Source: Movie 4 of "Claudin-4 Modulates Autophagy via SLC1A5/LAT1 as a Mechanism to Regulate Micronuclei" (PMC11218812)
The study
The authors raise or lower the protein claudin-4 in human ovarian cancer cell lines and examine micronuclei (small DNA bodies separate from the main nucleus), autophagy and amino acid transporters.

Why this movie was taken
It is live confocal imaging of cultured OVCAR8 cells that overexpress claudin-4 and carry the tandem reporter GFP-mCherry-LC3. LC3 marks autophagosomes. GFP (green) is quenched in acidic compartments, after fusion with lysosomes, while mCherry (red) is not, so red without green indicates LC3 in an acidic compartment. DNA is stained with Hoechst, apparently shown in white/grey. This is a small cropped region with the three channels merged; Movies 1 to 3 are the separate Hoechst, GFP and mCherry channels. No drug treatment is stated. The frames are numbered 0 to 29 with no unit, so the time interval is not known. Scale bar 5 µm.

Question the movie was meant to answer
How do DNA bodies and LC3-labelled structures move over time, and how are their positions related, if at all?

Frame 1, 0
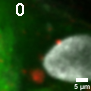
This is part of an OVCAR8 ovarian cancer cell overexpressing claudin-4: one interphase nucleus, stained by Hoechst, and the cytoplasm beside it. In autophagy, lipidated LC3 coats a membrane that closes around cargo, and the autophagosome then fuses with lysosomes. The tandem reporter follows this step, because acid quenches GFP while mCherry persists. Cancer cells can also shed DNA as micronuclei, often after chromosome missegregation, and in mouse fibroblasts some micronuclei carry LC3 inside acidic vesicles [PMC10112964]. The movie asks whether DNA bodies and LC3 compartments move together or merely pass each other.

At the start, autophagic flux appears to have reached acidic compartments in this cell: its distinct LC3 structures carry mCherry with little GFP. They include a compact body about 2 µm across against the nuclear edge, a larger one of 4 to 5 µm about 2 µm from the nuclear tip, and several faint puncta. A faint, round Hoechst signal of about 5 µm coincides with the larger body, at less than a tenth of nuclear brightness. It could be a micronucleus inside or overlapping the LC3 compartment, but is too dim to call from this frame.

The nucleus has a smooth outline with no bud visible. A smaller Hoechst-positive patch, similarly faint, lies farther out beside a weak mCherry punctum. Stronger diffuse GFP alongside probably marks unprocessed reporter in a neighbouring cell. Contact between the compact body and nucleus could be only overlap in depth.

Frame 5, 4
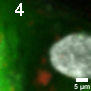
The nucleus and the large acidic LC3 body are carried together through the cytoplasm, and the Hoechst disc travels with the body. The nucleus recedes about 2.5 µm from the neighbouring cell and its tip becomes blunter, while the body follows over a similar distance and stays GFP-poor. The neighbour's edge hardly moves, so shared cytoskeletal forces or movement of this cell explain this better than stage drift.

The body's Hoechst signal nearly doubles while its mCherry falls by about a sixth, so it is not leakage from mCherry. A DNA body, probably a micronucleus, therefore sits within or directly over this LC3 compartment; its brightening probably reflects a change in depth, though the nucleus brightens slightly too.

The compact body keeps pace at the nuclear edge for most of the interval, then dims abruptly. Because mCherry resists acid, it more likely left the focal plane than was degraded. A faint mCherry spot gradually appears over the nucleus as a curved chromatin ridge sharpens, consistent with a vesicle above or below it and a change in focus or nuclear tilt. A GFP-rich spot now prominent at the nuclear rim may be an unacidified autophagosome.

The smaller Hoechst patch persists but fades, and its mCherry neighbour does not stay with it, which weakens the case for stable attachment.

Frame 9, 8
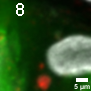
The DNA-bearing acidic LC3 body moves about 1.5 to 2 µm away from the neighbouring nucleus's flank while the nucleus changes shape, and the gap between them stays near 3 µm. The mCherry body becomes rounder and much brighter, losing its irregular side extension, so that its outline now matches the Hoechst disc more closely. GFP becomes visibly lower inside it than in the surrounding cytosol, as expected for a sealed, acidic compartment, although better focus could reveal both. The mCherry is strongest on one side while Hoechst fills the disc more evenly, so LC3 may be denser over part of the DNA body.

A smaller mCherry body travels 2 to 3 µm in the same direction and sharpens.

The nucleus narrows and its tip moves back about 1 µm toward the neighbouring cell. A rounded GFP-rich body, probably part of another cell, comes into view beneath the nucleus and enlarges; the overlying nuclear edge withdraws and begins to flatten. Pressure from it could deform the nucleus, but the fading chromatin ridge and mCherry spot show that the optical section shifts too.

The GFP rim spot persists for two more frames and resolves into two spots along the envelope before disappearing. Without mCherry, these fit young LC3 vesicles.

The smaller Hoechst patch approaches the nucleus by about 4 µm and now overlaps weak GFP and mCherry signal, in projection only.

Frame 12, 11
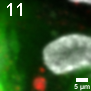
The large LC3 body and the DNA inside its outline move as one unit, independently of the nucleus. The nucleus advances about 1.5 to 2 µm toward the neighbouring cell, mostly in the first step, then nearly stops. The body instead covers about 2 µm at a fairly steady pace, with its Hoechst and mCherry centres staying within about 0.5 µm, and its gap to the nucleus grows from about 3 to over 4 µm. A carried DNA body explains this better than chance overlap. Microtubule motors could move it, though cytoplasmic flow could contribute. It remains GFP-poor, and its Hoechst signal strengthens again. The smaller mCherry body turns back and carries no comparable Hoechst.

The underside of the nucleus indents abruptly in the first step, just above the GFP-rich rounded body, which roughly doubles its visible area. Compression between the two is therefore a good candidate for the shape change, though a tilt of the nucleus could contribute. The Hoechst-poor spot near the nuclear tip is probably a nucleolus.

The smaller Hoechst patch stays close to the nucleus and gains a clearer GFP spot, while the mCherry punctum beside it brightens, separates and disappears. Blue and green signal without mCherry could be autofluorescence, so its DNA identity remains doubtful. Another nucleus edges into view beside an mCherry spot, so far showing proximity only.

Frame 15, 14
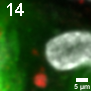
The nucleus and the DNA-bearing LC3 body shift together again, mostly sideways, away from the GFP-rich body beneath the nucleus. The nucleus moves about 1.5 µm in this direction and backs only about 1 µm away from the neighbouring cell; the LC3 body shifts by 1 to 1.5 µm, and both slow in the last step. The neighbour's edge barely moves, so cytoskeletal pulling, flow or displacement by the GFP-rich body is more likely than drift. That body enlarges further and the nuclear indentation above it deepens slightly, which fits compression. A second Hoechst-poor zone sharpens near the tip, so the optical section probably changes too.

The Hoechst disc stays inside the mCherry outline, where GFP is depleted, consistent with a micronucleus held in an acidic LC3 compartment.

The smaller mCherry body dims against the large one. They may be docked, but there is no resolved fusion, and loss of focus would look similar. Two weak mCherry puncta with tiny GFP specks suddenly appear ahead of the nuclear tip, and one mCherry punctum remains a frame later. They probably are fast-moving LC3 vesicles at mixed stages of acidification.

The doubtful smaller patch keeps following the nucleus without an mCherry partner. The second nucleus leaves view while its mCherry neighbour stays, arguing against fixed attachment.

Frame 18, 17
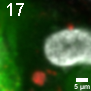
Small acidic LC3 compartments are far more mobile than the nucleus or the large LC3 body. An mCherry body about 2 to 3 µm across, with little GFP, appears at the upper nuclear edge only in the last step. It probably arrived by motor transport or from another depth, since de novo autophagosome formation would normally show GFP first. Apparent contact with the nucleus does not show cargo capture.

The punctum ahead of the nuclear tip shuttles toward the large body and partly back, then fades, as expected for bidirectional microtubule transport. Two elongated puncta now lie between the large body and nucleus, so fusion of the smaller body remains unproven.

The nucleus shifts sideways about 1.5 µm, and the large body follows by roughly 1 µm, still GFP-poor. The doubtful DNA patch moves with the nucleus, without an LC3 partner. A faint pale wedge newly seen below the nucleus could be a small bud or out-of-focus chromatin; one frame cannot decide.

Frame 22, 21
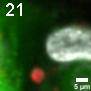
The nucleus and the DNA-bearing LC3 body share another displacement, probably from cytoskeletal pulling, flow or crowding within this region, as the neighbouring cell's edge hardly moves. The nucleus shifts sideways by 1 to 2 µm and narrows slightly, and the LC3 body moves about 1.5 µm, leaving a slightly wider gap of about 6 µm. Its mCherry becomes brighter on one side, whereas Hoechst fills the whole 5 µm disc and now shows a brighter rim. The paler side is therefore where LC3 is weaker over persistent DNA. With GFP depleted inside, this best fits a micronucleus within an acidic LC3 compartment, still intact at this resolution.

The mCherry body at the upper nuclear edge collapses to a faint smear within one frame, and weaker puncta then lie farther along that edge. Vesicle transport or defocus would explain this, and the contact was brief. Of the two elongated puncta, one remains resolved, keeping pace with the nucleus as it dims.

The GFP-rich rounded body keeps enlarging against the indented side of the nucleus and contains weak, textured Hoechst, perhaps from another nucleus out of focus.

The pale wedge persists as a discrete Hoechst bump on the nuclear underside in every frame without detaching, which favours a bud or fold over a momentary blur. The doubtful smaller patch barely moves this time, weakening the earlier impression that it follows the nucleus.

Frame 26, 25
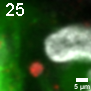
The large LC3 body and its DNA close in on the nucleus together. They travel about 2.5 µm, mostly mid-interval before nearly stopping, while the nuclear tip advances 1 µm or less, so their gap shrinks from about 6 to 4 µm without contact. The body's trailing side tapers, as expected if motors pull a deformable compartment, though cytoplasmic flow could also contribute: a small mCherry punctum farther from the nucleus shifts the same way by about 1 µm and carries hardly any Hoechst.

The body stays GFP-poor. Its brighter mCherry side evens out and then partly returns, which suggests rotation or redistribution of LC3, while the Hoechst disc remains complete and reaches about a quarter of nuclear brightness. The DNA shows no loss that would signal digestion; its slight gain is more likely depth than added DNA.

The last elongated punctum between body and nucleus fades and vanishes, with no visible fusion. An mCherry spot at the upper nuclear edge brightens and dims within two frames, again brief proximity.

The nucleus stays pinched behind its tip where the GFP-rich body presses close. The pale wedge between them stays attached, while a separate Hoechst-bright edge sharpens on the far side of the GFP-rich body, probably the margin of another nucleus.

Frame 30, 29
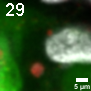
The DNA-bearing LC3 body stops approaching the nucleus: it shifts by only about 0.5 µm, and a gap of 4 to 5 µm persists. It stays GFP-poor, and its mCherry dims by about a quarter while its Hoechst falls by only about a tenth. The mCherry of the neighbouring cell does not fade, so general bleaching is unlikely; a small depth change or turnover of the LC3 reporter could explain it. The DNA remains as a round disc, so no digestion or escape is visible.

Small acidic LC3 vesicles keep moving. A pair of mCherry puncta appears ahead of the nuclear tip, separates and dims, then an elongated signal lies higher; finally one brighter punctum sits at the upper nuclear edge. These may be the same vesicles moving on microtubules, but their identities are lost between frames.

The nucleus keeps a shallow indentation against the GFP-rich body, a little flatter in the last frame, so the deforming load appears to persist. The pale wedge remains attached between them. A GFP speck and then faint mCherry specks lie beside it in the last three frames, close enough to ask whether LC3 vesicles visit a nuclear bud, but without visible capture.

Across the movie, one DNA body shares its position with a large acidic LC3 compartment throughout, while its formation and engulfment are never seen.

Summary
LC3 coats forming autophagosomes, and acidification after lysosome fusion quenches GFP but spares mCherry. In this claudin-4-overexpressing OVCAR8 cell, one LC3 body about 5 µm across carries mCherry and little GFP, and a round Hoechst disc of the same size coincides with it from 0 to 29. The disc is faint at 0 and rises to about a quarter of nuclear brightness by 25, probably as it comes into better focus, while mCherry varies separately. This best fits a micronucleus inside an acidic LC3 compartment. Its mCherry outline rounds up to match the DNA by 8. The pair shares displacements with the nucleus (0–4, 11–14, 14–21) but also moves on its own (8–11, 21–25). Its gap to the nucleus widens from about 2 µm at 0 to 6–7 µm by 20–21, then shrinks to 4–5 µm. Smaller mCherry vesicles, without comparable Hoechst, come and go within a few frames. A GFP-rich rounded body, probably part of another cell, enters beneath the nucleus from about 5. The nucleus indents over it abruptly at 8–9, deepens further by 14, and stays shallowly indented to 29. No DNA body visibly leaves the nucleus.

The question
The movie largely answers this. One cytoplasmic DNA body and the large LC3 compartment are a lasting, co-moving pair: their centres stay within about 1 µm at all times (0–29), even when they move independently of the nucleus (8–11, 21–25). Leakage of mCherry into the Hoechst channel cannot explain it, because Hoechst rises about fourfold without a matching rise in mCherry, and bright small mCherry puncta show little Hoechst. In mouse fibroblasts, micronuclei with LC3 have been found in acidic vesicles [PMC10112964], and in HeLa cells LC3 lies next to micronuclei [PMC3967805]. Engulfment itself precedes the movie, and the DNA shows no visible digestion. Single-plane imaging cannot exclude close overlap in depth. Other relations are transient: small LC3 vesicles touch the nuclear edge only briefly (0–3, 17, 29), and the smaller Hoechst patch meets mCherry around 0 and 8–9 and may not be DNA.

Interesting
1. LC3 is uneven over the DNA body, with one strongly mCherry side while Hoechst fills the disc (8–25), and mCherry falls more than Hoechst at 25–29. LC3 may coat part of the micronucleus, or acidic digestion may be slow. Confidence is good for the association, low for either explanation. Z-stacks with histone, lamin and LAMP1 markers, with and without lysosome inhibition, would test it.

2. The nucleus indents where a GFP-rich rounded body arrives (8–29), and Hoechst is bright along that edge. Crowding may compress a compliant nucleus. Confidence is moderate for compression, because tilt also occurs. Three-dimensional lamin imaging with a membrane marker would separate these and identify the body.

3. A Hoechst-positive wedge stays attached beneath the nucleus (17–29), with LC3 specks close by at 27–29. It could be a nuclear bud or a fold. Confidence is low. Longer z-resolved imaging would show whether it detaches or recruits LC3.

